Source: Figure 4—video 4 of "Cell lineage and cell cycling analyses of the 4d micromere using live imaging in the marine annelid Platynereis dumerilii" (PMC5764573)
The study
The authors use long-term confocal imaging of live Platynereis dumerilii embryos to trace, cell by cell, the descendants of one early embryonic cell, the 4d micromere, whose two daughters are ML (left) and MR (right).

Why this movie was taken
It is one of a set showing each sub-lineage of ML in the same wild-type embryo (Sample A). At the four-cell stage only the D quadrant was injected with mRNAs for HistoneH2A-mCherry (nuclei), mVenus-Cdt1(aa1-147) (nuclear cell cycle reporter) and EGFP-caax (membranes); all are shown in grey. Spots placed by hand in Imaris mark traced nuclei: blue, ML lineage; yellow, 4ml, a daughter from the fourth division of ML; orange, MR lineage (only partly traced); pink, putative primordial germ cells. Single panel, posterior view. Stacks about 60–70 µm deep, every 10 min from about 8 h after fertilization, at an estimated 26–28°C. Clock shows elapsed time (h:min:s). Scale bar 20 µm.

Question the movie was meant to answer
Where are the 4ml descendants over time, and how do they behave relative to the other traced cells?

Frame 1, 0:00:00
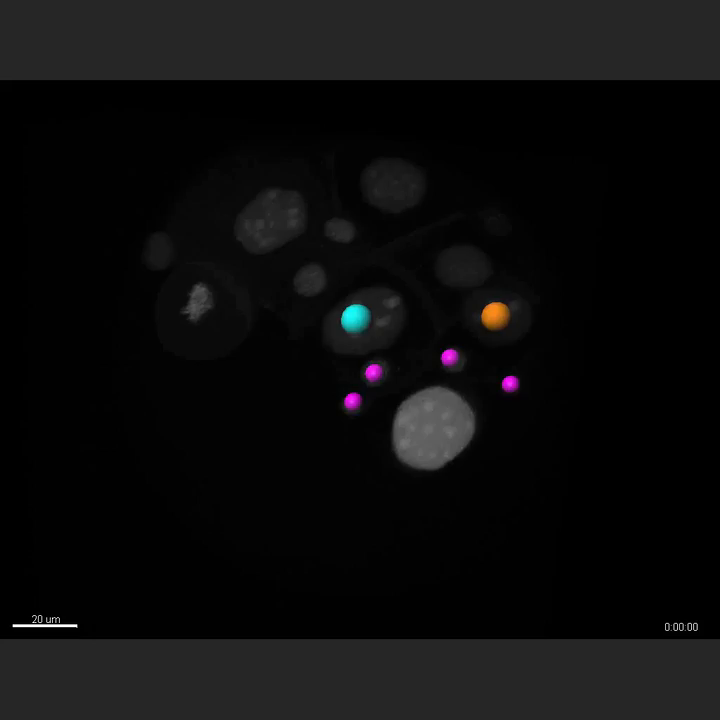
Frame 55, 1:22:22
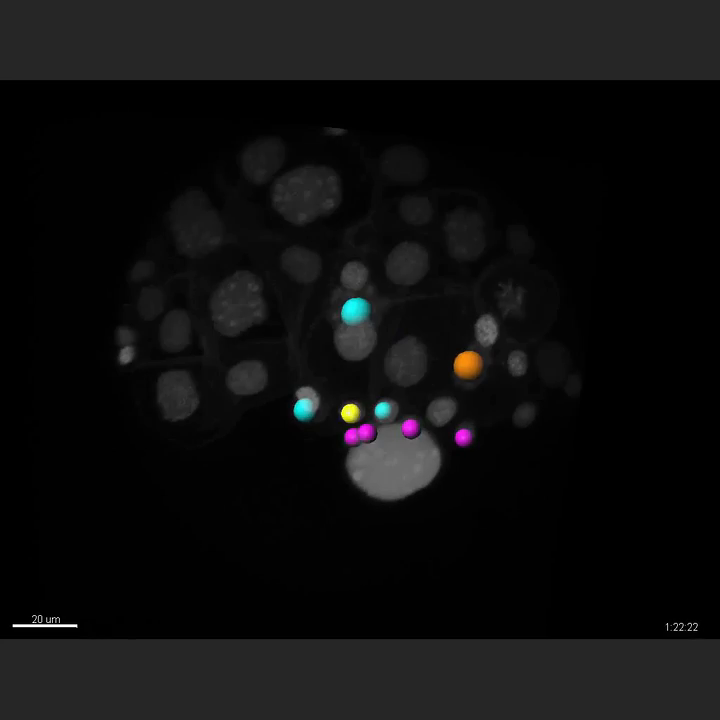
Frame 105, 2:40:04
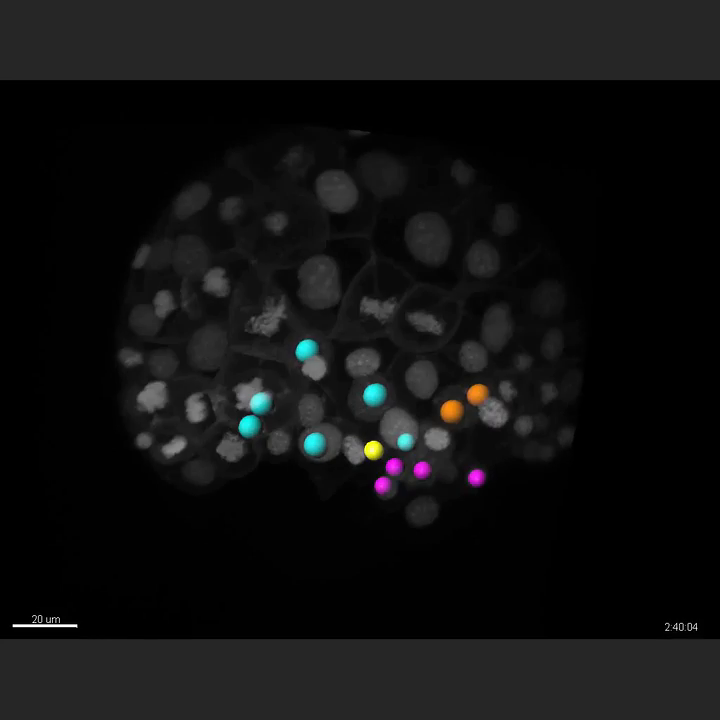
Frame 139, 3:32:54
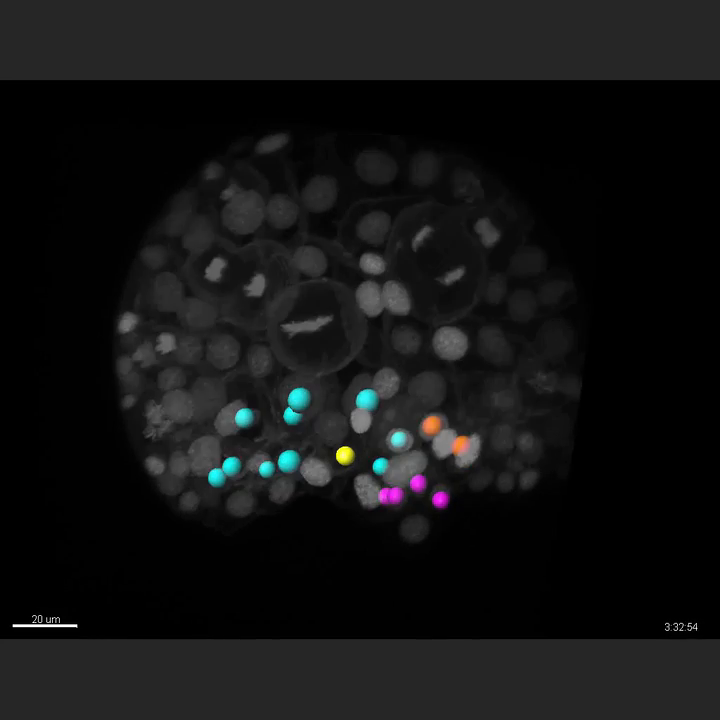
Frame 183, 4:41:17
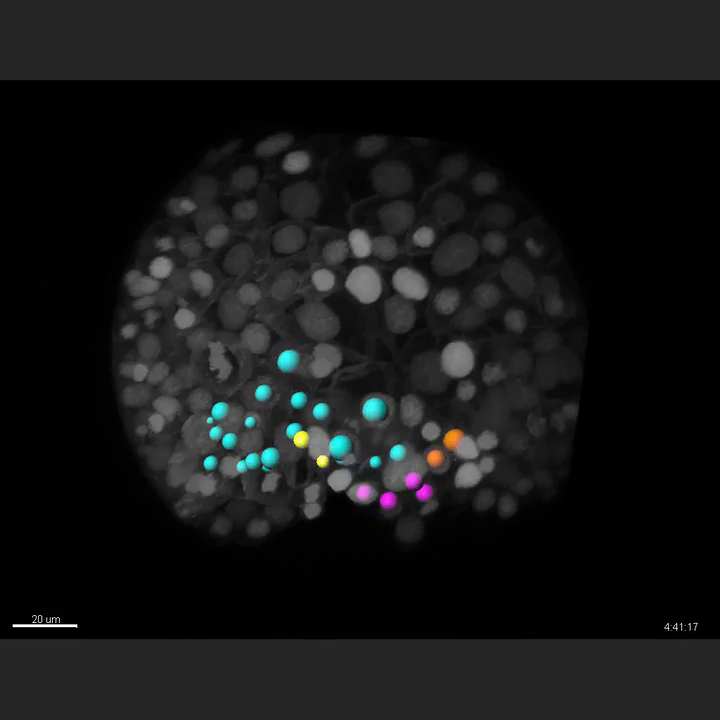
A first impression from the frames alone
Cell cycle delay is graded by birth order, with the germ cells at the quiescent extreme. Seen here for 4ml and read with companion tracings for others in the notes: first cycles last about 4.2 h (3ml), 3.7 h (4ml), 1.8 h (5ml) and 0.8 h (6ml), and the four earlier-born germ cells never visibly divide. Slowness therefore declines along the series and does not end sharply at the germline boundary. Inference: a factor that slows the cycle, such as a germ-plasm component, low cyclin supply or small inherited volume, may be diluted with each ML division. Signals from the germ cells to nearby daughters could give the same gradient.

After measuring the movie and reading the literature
Two small sister-line cells wait hours before dividing
In one worm embryo, the two small body-tissue cells born just after the germ-cell precursors waited about four hours before dividing, within the same ten minutes, while the next four daughters divided within one to two hours; the last-born cell was slow again, so slowness does not simply fade with birth order.

What could not be tested comes first. The 3ml-6ml series comes from one side of one embryo; no other sample marks these cells. Cell volume, germ-plasm content and the effect of germ cells were not measured, and my attempt to read the cell cycle reporter failed its control.

The left mesoblast of Platynereis buds off two putative germ cells, then 3ml to 8ml, leaving 8ML. The first reader proposed that slowness fades with birth order, with germ cells at the quiescent extreme.

The four numbers hold, 4 of 4 cells: 3ml waits 25 time points (4.2 h), 4ml 22 (3.7 h), 5ml 11 (1.8 h) and 6ml 5 (0.8 h), each ±10 min.

The birth-order gradient holds only in part. 3ml and 4ml divide between the same two stacks though born 30 min apart, so their difference is birth time. The published tree shows 7ml and 8ml also at about five time points, so 3 of 3 from 6ml on are level. The last-born, 8ML, waits about 21, and its slow cycling repeats in 5 of 5 plotted traces from three embryos. Birth order alone cannot explain it.

Size is the better correlate so far. The 3 slow dividing cells are ones the authors call small or very small; the 4 faster ones are larger. Smaller embryonic cells also cycle more slowly in C. elegans (PMC4309120). But 5ml takes twice as long as 6ml without a stated size difference, a size timer would not require 3ml and 4ml to divide together, and fate changes with size. Position fits too: 3ml and 4ml lie beside the germ cells, and 8ML progeny touch them. Cause is open.

The reporter reading does not help. The 4ml position lost green signal at time points 14-16 (green/red about 0.2), but germ-cell positions, which the paper shows as steady, ranged from 0.42 to 2.82 in the same measurement, and 3ml showed no such fall. I withdraw it.

In Crepidula, 3mL/R and 1mL/R wait for days while germ cells come from 2m (PMC3724503), so long waits in this lineage need not be ranked from the germ line.

The intervals are already drawn in the paper's tree. The text does not discuss them and groups 3ml-8ml as fast cycling. What is left as new is small: that label hides two four-hour first cycles, ending together. Measuring volume and division time of 3ml/3mr and 4ml/4mr in the authors' other stacks would separate size, shared release and rank.

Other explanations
1. Dilution of germ plasm or another brake with each division. Test needed (Vasa/Nanos in 3ml-6ml) cannot be run here. For: 4 of 4 ordered over 3ml-6ml; Vasa enriched in the four pPGCs. Against: flat for 6ml-8ml (not fatal, since dilution can saturate) and slow 8ML, which it does not explain. About 0.17.
2. A shared release cue for 3ml and 4ml. Test needed: division times of 3mr/4mr and other embryos; not traced. For: same 10-min interval. Against: one pair, coincidence possible; does not explain 5ml or 8ML. About 0.18.
3. Slowing by neighbouring pPGCs. Test needed: ablation. For: 3ml and 4ml lie beside pPGCs, and 8ML progeny touch pPGCs, so all 3 slow cells fit position as well. Against: proximity is confounded with size. About 0.1.
4. Tracing error. For: no clear mitotic figure under the spots at tp25-26 in projection. Against: continuous spots in the authors' 3D data. About 0.05.

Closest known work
Nearest: PMC5764573 (source, opened), whose tree contains the intervals. What is left: naming the series and noting that the "fast cycling" label hides two first cycles of about 4 h that end together.
PMC3724503 (Crepidula 4d, opened passages): 3mL/R, like 1mL/R, do not divide for a few days. Same: long waits in some 4d teloblast daughters. Differs: mollusc; germ cells come from 2m, so waits are not graded from the germ line.
PMC4309120 (C. elegans, opened passages): cycle duration rises as cell volume falls, with lineage-specific strength. Differs: other phylum, volumes measured.
PMC3348064 (Platynereis PGCs, opened passages): Vasa-positive secondary mesoblasts stop taking up EdU. Differs: no 3ml/4ml cycle lengths in passages read.
PMC6805352: search result only, not opened.

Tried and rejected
Three registrations of the colour movie onto the traced movie. Checks were visibly offset. A check correlated at 0.77-0.91 but the pPGC control, expected to be steady, varied 0.42-2.82, so the apparent loss of Cdt1 signal in 4ml is withdrawn as evidence. MR and Sample B tracing not attempted: unmarked small nuclei in a projection cannot be identified safely. Volume not measured. Searches for leech blast-cell, sea-urchin small-micromere and nereid mesoblast comparisons gave nothing closer.

